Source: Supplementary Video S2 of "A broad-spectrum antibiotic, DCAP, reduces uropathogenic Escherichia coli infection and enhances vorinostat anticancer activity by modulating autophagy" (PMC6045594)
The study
The authors look for small molecules that affect autophagy, the cell's recycling pathway, by live fluorescence imaging of cultured human cells carrying a fluorescent autophagy marker. Test compounds are compared with vehicle (DMSO) and with a reference drug.

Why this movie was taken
It is the reference-drug condition. Human osteosarcoma U2OS cells express LC3 fused to a red fluorescent protein (LC3-RFP, red), a marker of autophagosomes, delivered by a viral vector. They are treated with 50 µM chloroquine (CQ), a known autophagy inhibitor. Companion movies show DMSO and a test compound. Single panel, one red channel, live widefield imaging on an inverted microscope at 37 °C. One frame every 25 min; the printed clock runs from 00:00 h to 13:45 h over 34 frames (the legend says a 12 h period). No scale bar is seen in the supplied frames. The file is identified from its caption; no treatment label is printed in these frames.

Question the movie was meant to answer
Does the amount or distribution of LC3-RFP signal within the cells change over time in chloroquine, and if so, how and when?

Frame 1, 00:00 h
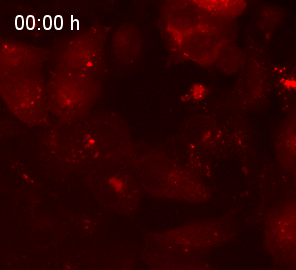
These osteosarcoma cells run autophagy continuously, wrapping cytoplasm in double membranes and delivering it to lysosomes for digestion. LC3 starts as a soluble protein spread through cytosol and nucleus; once coupled to lipid, it attaches to the growing autophagosome, so diffuse LC3-RFP reports the free pool and puncta report LC3 gathered on or inside vesicles. After fusion, LC3 on the inner membrane is normally degraded. Chloroquine accumulates in lysosomes, where it impairs digestion, and in other work it also hinders autophagosome–lysosome fusion. Formation should therefore outpace clearance and puncta should build up. Blocked flux is the expected cause, but chloroquine can also promote LC3 lipidation by a non-canonical route [PMC7138195], so puncta alone cannot prove it.

At the start the cells already hold some vesicle-bound LC3, and they differ widely. Several carry a strong diffuse pool with few puncta, while dimmer neighbours show scattered dots or a compact clump, often beside the nucleus, where lysosomes commonly gather. Uneven viral expression probably explains much of this range. The granular cluster in the close-up has almost no diffuse signal around it, so it could belong to a weakly expressing cell or be a remnant of a dead one. Because RFP tolerates acid and resists proteolysis, some early puncta may be lysosomes holding old reporter, or aggregates of overexpressed LC3, rather than new autophagosomes.

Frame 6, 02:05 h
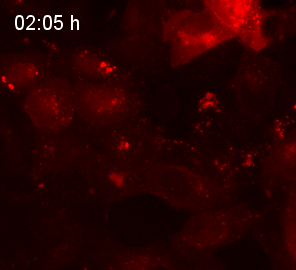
Cells go on dividing in the first hour of chloroquine, while the vesicle-bound LC3 pool has only begun to change. A dim cell between the upper-left group and the strong expressers becomes a smooth ball at 00:25, two abutting round daughters at 00:50, and flattened cells by 01:15. Its LC3 looks almost wholly diffuse while round, though thickness hides small vesicles.

The clearest vesicle change is in the upper-left group, where one cell goes from a single prominent punctum to several large ones by about 01:15, which then gather into a tight cluster. That fits undigested vesicles collecting and perhaps fusing in swollen lysosomes, though motor-driven clustering of existing vesicles would look similar. Most other cells gain few puncta, so a general block is not yet visible.

The isolated granular cluster loosens, sheds granules and reshapes repeatedly, making a weakly expressing living cell more likely than a dead remnant. By contrast, the smooth perinuclear body in a dim cell barely changes, as expected of an aggregate or a stable, packed lysosomal mass.

More of the strong expressers comes into view at the upper edge, partly because the field slips, and they brighten diffusely. Entry, thickness or reporter synthesis could explain this, so total signal is a poor measure of block.

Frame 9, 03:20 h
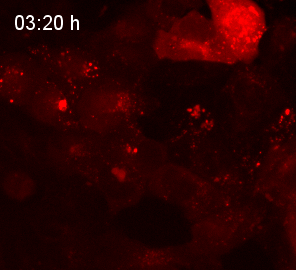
LC3-bearing vesicles are enlarging or gathering in several cells, and separate puncta start to increase in the left-hand group. The clearest case there is a cell with fine scattered puncta that gains a small bright focus by 02:30, which becomes one large body by 02:55 and then holds, while its diffuse LC3 dims. Growth this fast probably reflects existing vesicles being carried together and merging more than new synthesis. The dimming could mean free LC3 moving onto membranes, but the cell flattening or spreading would look the same.

Its upper neighbour does the reverse: the tight cluster resolves into separate round vesicles, so the earlier gathering there was largely reversible clustering rather than fusion. The granular cluster also splits and trails granules, showing that transport still works.

A dim cell at the field's left edge rounds up by 02:55 with its large vesicles pushed to one side; at 03:20 it is a smooth ball with almost none visible. Premitotic rounding is likely, and the vesicles have probably moved out of focus or dispersed.

In the brightest cell, puncta become more numerous and coarser, as blocked clearance predicts, but the cell also becomes more compact by 03:20, which would crowd and brighten its contents. The response remains uneven among dim cells.

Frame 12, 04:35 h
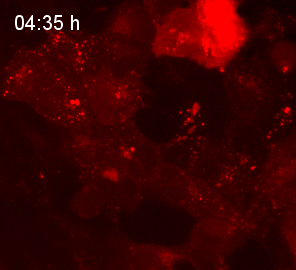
The brightest cell has divided, so 50 µM chloroquine does not stop this cell completing mitosis. It rounds into a smooth oval by 03:45, forms two abutting round bodies by 04:10, and by 04:35 its lower part is spreading again with puncta at the margin. The compaction I noted at 03:20 was therefore probably premitotic rounding, and the surge in brightness reflects a thicker cell, not more LC3. Saturation hides any vesicles in the rounded phase.

The dim cell at the left edge flattens again by 04:10 and has probably divided, though its second daughter is faint. A single large focus is back beside a nucleus, so the vesicles lost from view at 03:20 had not been destroyed. Another dim cell, next to the smooth perinuclear body, rounds into a ball at 04:35.

The other cells give better evidence of blocked clearance. Puncta become more numerous around the left-hand clusters and toward those cells' edges by 04:10, and also in the dim cells of the lower centre. Undigested autophagosomes and autolysosomes would build up this way, although flattening or sharper focus could reveal more of them. The large body that held since 02:55 resolves into adjoining lobes, suggesting packed vesicles rather than complete fusion. The smooth perinuclear body stays intact.

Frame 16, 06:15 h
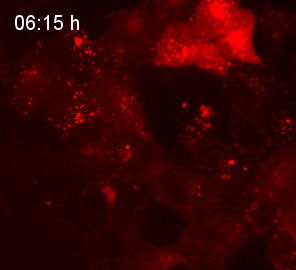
Two sets of daughters are re-adhering and flattening. The dim ball beside the smooth perinuclear body is two abutting round daughters at 05:00 and flattens by 05:25, when puncta ring one daughter's nucleus. The daughters of the brightest cell, which settle from 05:00 to 06:15, keep bright, thick centres while puncta become visible in their thinner margins. Their falling brightness probably reflects spreading rather than LC3 loss, and these puncta may simply have been hidden before.

The adjoining strong expresser gives better evidence of blocked clearance. It held a few puncta at 04:35, but from 05:25 a dense band of them persists across its lower half while its diffuse pool stays strong, suggesting that vesicles accumulate without exhausting free LC3. Changes in cell shape could contribute.

Elsewhere the raised number of puncta holds steady and vesicles mainly redistribute. The lobed body in the left-hand group disperses into separate round vesicles, confirming that it was a packed cluster, while its upper neighbour and a cell at lower right gather scattered puncta into larger foci by 06:15. The granular cluster sheds a piece that stays separate. Transport therefore continues, and large foci alone do not prove fusion.

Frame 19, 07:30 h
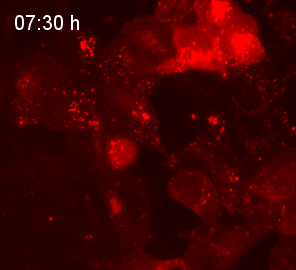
Two cells near the middle of the field are pulling in from their neighbours. One, flat until 07:05, is a smooth ball by 07:30, with its vesicles crowded to one side and a gap left where it had spread. The speed and smooth outline resemble the earlier premitotic rounding, so it is probably entering mitosis, though stress-induced detachment is possible until it divides. Its sudden diffuse brightening mostly reflects thickness rather than new LC3. The second cell, below it, has only partly contracted, so its fate is less clear.

Blocked clearance shows better in the flat cell bordering the empty space. It held only fine puncta at 06:15, gains one large vesicle by 06:40 and a second by 07:05; these then adjoin as a lobed body while smaller puncta persist around them. Fusion or tight packing could explain this. The strong expresser's vesicle band also becomes denser and coarser, but the cell is reshaping, which concentrates its contents. The granular cluster's detached piece remains separate.

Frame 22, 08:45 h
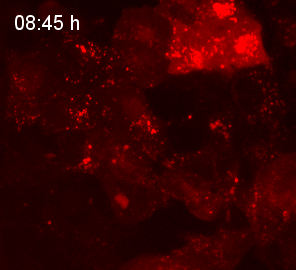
Both contracting cells have completed division, confirming mitosis and resolving the second cell's fate. The first is two abutting round daughters by 07:55; the second rounds by 07:55 and splits by 08:20. Both pairs are flattening by 08:45, so chloroquine has not prevented mitotic exit or re-adhesion here. Their diffuse LC3 dims as they spread, again probably a thickness effect.

Most bright vesicles I placed inside the first rounded cell lie beside its daughters at 07:55, so they may belong to an overlapped neighbour; uneven inheritance is less certain. The second cell's puncta almost vanish while it is round and reappear in its daughters. Focus or dispersal could explain this, as could the reduced autophagosome formation reported in mitosis.

In the strong expresser, coarse puncta spread across the cell as it flattens, and they remain numerous without crowding, which strengthens the case for blocked clearance. The lobed body in the flat cell separates into several vesicles, favouring packing over fusion.

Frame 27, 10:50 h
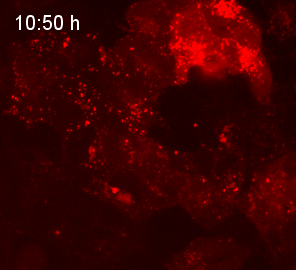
Vesicle-bound LC3 is now abundant in strong expressers and in their weaker neighbours. By 10:00 two neighbouring strong expressers hold dense, coarse fields of puncta, which persist to 10:50 even as both cells stay spread. Crowding from rounding therefore cannot explain them, although transport toward the cell centre probably adds to the density. This fits continuing autophagosome formation with poor clearance. In the left and central flat cells, tight clusters loosen into many separate, similar-sized puncta, showing that vesicles still move and have not simply merged into giant bodies.

A dim cell beside the empty space probably rounded between 08:45 and 09:10: its scattered puncta vanish as a diffuse ball with fine puncta appears nearby. At 09:35 the ball lies blurred against the strong expressers, and a second blurred lobe of similar brightness has appeared beside it, under the right-hand one. That pair could be two daughters, but the lobe merges with an extension there and may belong to the strong expresser, so division is possible, not shown. The ball is still round at 10:50, later than in the divisions seen clearly, so delayed recovery or stress-induced detachment also remains possible. The smooth perinuclear body persists; a small focus appears beside it at 10:25 and is larger and brighter at 10:50, suggesting vesicles gathering.

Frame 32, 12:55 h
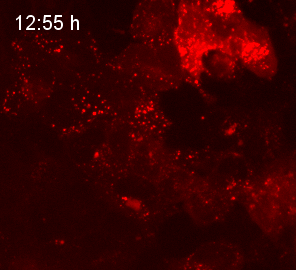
Vesicle-bound LC3 stays high in the strong expressers, and its organization is now clearer. The dense patches of 11:15–11:40 loosen by 12:30 into many coarse, separate puncta, so they were largely crowded vesicles rather than giant fused bodies. The right-hand cell then withdraws its lower extension and packs its vesicles again by 12:55, so that late density is partly shape change. In the two central flat cells, rounder, more distinct puncta stand out by 12:30–12:55. Swelling or fusion of undigested autolysosomes could enlarge them, although focus may contribute; a further rise in number is not clear.

The round, blurred cell beside the strong expressers comes into focus from 11:15 and dims, with puncta at its margin, so it is probably settling onto the substrate. Its outline stays round and no wider, so full re-spreading is not shown, and neither recovery after mitosis nor lasting stress can be excluded. The smooth perinuclear body persists while its adjacent focus shrinks and small puncta appear nearby, suggesting a dispersing vesicle cluster.

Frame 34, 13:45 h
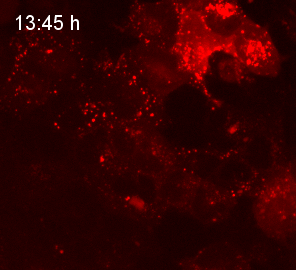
The cells end the movie still loaded with vesicle-bound LC3, and this last interval mainly rearranges that pool. The left-hand strong expresser keeps many coarse puncta while its thin process beside the empty space becomes brighter, with vesicles strung along it by 13:45, so undigested vesicles probably still enter or move through extensions. Its right-hand neighbour's packed mass partly opens into separate puncta. In the central flat cell, a compact field spreads into an arc, while its left neighbour gathers its puncta, so neither shows a clear net gain. Across the field slightly fewer puncta are resolved than at 12:55, through clustering, focus, bleaching or some clearance. The lower-right cell draws in its lower edge and becomes rounder; whether it will divide is unknown.

Overall, LC3 shifts gradually toward puncta, in weak as well as strong expressers. The field holds about twice as many separate puncta by 04:35 as at the start and three times as many at the peak near 11:40, with some very dim cells still showing few. That fits chloroquine-blocked clearance, but LC3 puncta alone cannot separate poor fusion from poor digestion or exclude increased LC3 lipidation.

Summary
Autophagosomes carry lipid-coupled LC3 to lysosomes, where digestion normally clears it. Chloroquine impairs lysosomal clearance, and in other work also fusion, so LC3-RFP vesicles should accumulate while formation continues. At 00:00 the cells vary widely: some have mostly diffuse LC3 with few puncta, while others hold scattered dots or clumps. Puncta then increase gradually, slowly at first and faster from about 02:55 to 05:00, in the left-hand group, the dim lower-centre cells and the strong expressers. Resolved puncta across the field number about 180 at the start, 400 at 04:35 and 490 at 08:45, peak near 570 at 11:40, and end near 460. Brighter, coarser puncta also increase. Vesicles keep moving throughout, and clusters keep loosening. At least five cells divide, their daughters appearing at about 00:50, 04:10, 05:00, 07:55 and 08:20, and one at the left edge probably does near 03:45; daughters re-adhere. Rounding brightens cells temporarily, so brightness alone does not report autophagy.

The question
Yes, though the movie answers it only partly. LC3-RFP shifts toward many separate puncta in strong and weak expressers alike: about twofold by 04:35 and threefold near 11:40, then a modest decline that clustering, focus or bleaching could cause. The count in strong expressers is inflated because more of them enters view. The left-hand group keeps its diffuse signal for about 5 h, then loses most of it by 13:45, which fits LC3 moving onto membranes but also flattening or bleaching. The change in distribution is clear; total amount is not, because shape, movement, focus, saturation and reporter synthesis alter brightness. In the DMSO movie the same kind of count stays far lower (about 14 rising to 63) and LC3 remains mainly diffuse, which supports a chloroquine effect. It is one field, softer in focus, and the chloroquine field already had more puncta at its first frame. Blocked flux still needs a flux assay, since chloroquine can also promote non-canonical LC3 lipidation [PMC7138195].

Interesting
1. Cells divide in chloroquine, as in DMSO, and puncta almost vanish from two dim cells while they are round (03:20 and 07:55), then reappear. In the first, one large focus is back by 04:10, favouring displacement or dispersal over destruction. Autophagosome formation is repressed in mitosis in other work [PMC7138195], but LC3 puncta outlive that window. Division is certain for five cells; the puncta loss is uncertain because of focus. Z-stacks with chromatin and lysosome markers, with and without chloroquine, would test it.

2. A smooth body, beside the nucleus in a dim cell, persists from 00:00 to 13:45 while vesicle clusters elsewhere disperse. It may be an LC3 aggregate or a packed lysosomal mass. Persistence is well supported; identity is a guess. Photobleaching recovery, LAMP1 and p62 staining, and a lipidation-deficient LC3 mutant would help.

3. Large foci repeatedly resolve into separate vesicles, as in the left-hand group at 02:55–06:15. Chloroquine-loaded vesicles may cluster reversibly rather than fuse. I am fairly confident for the cells followed, though 25-min intervals hide individual contacts. Faster imaging with lysosome labelling and microtubule disruption would test it.

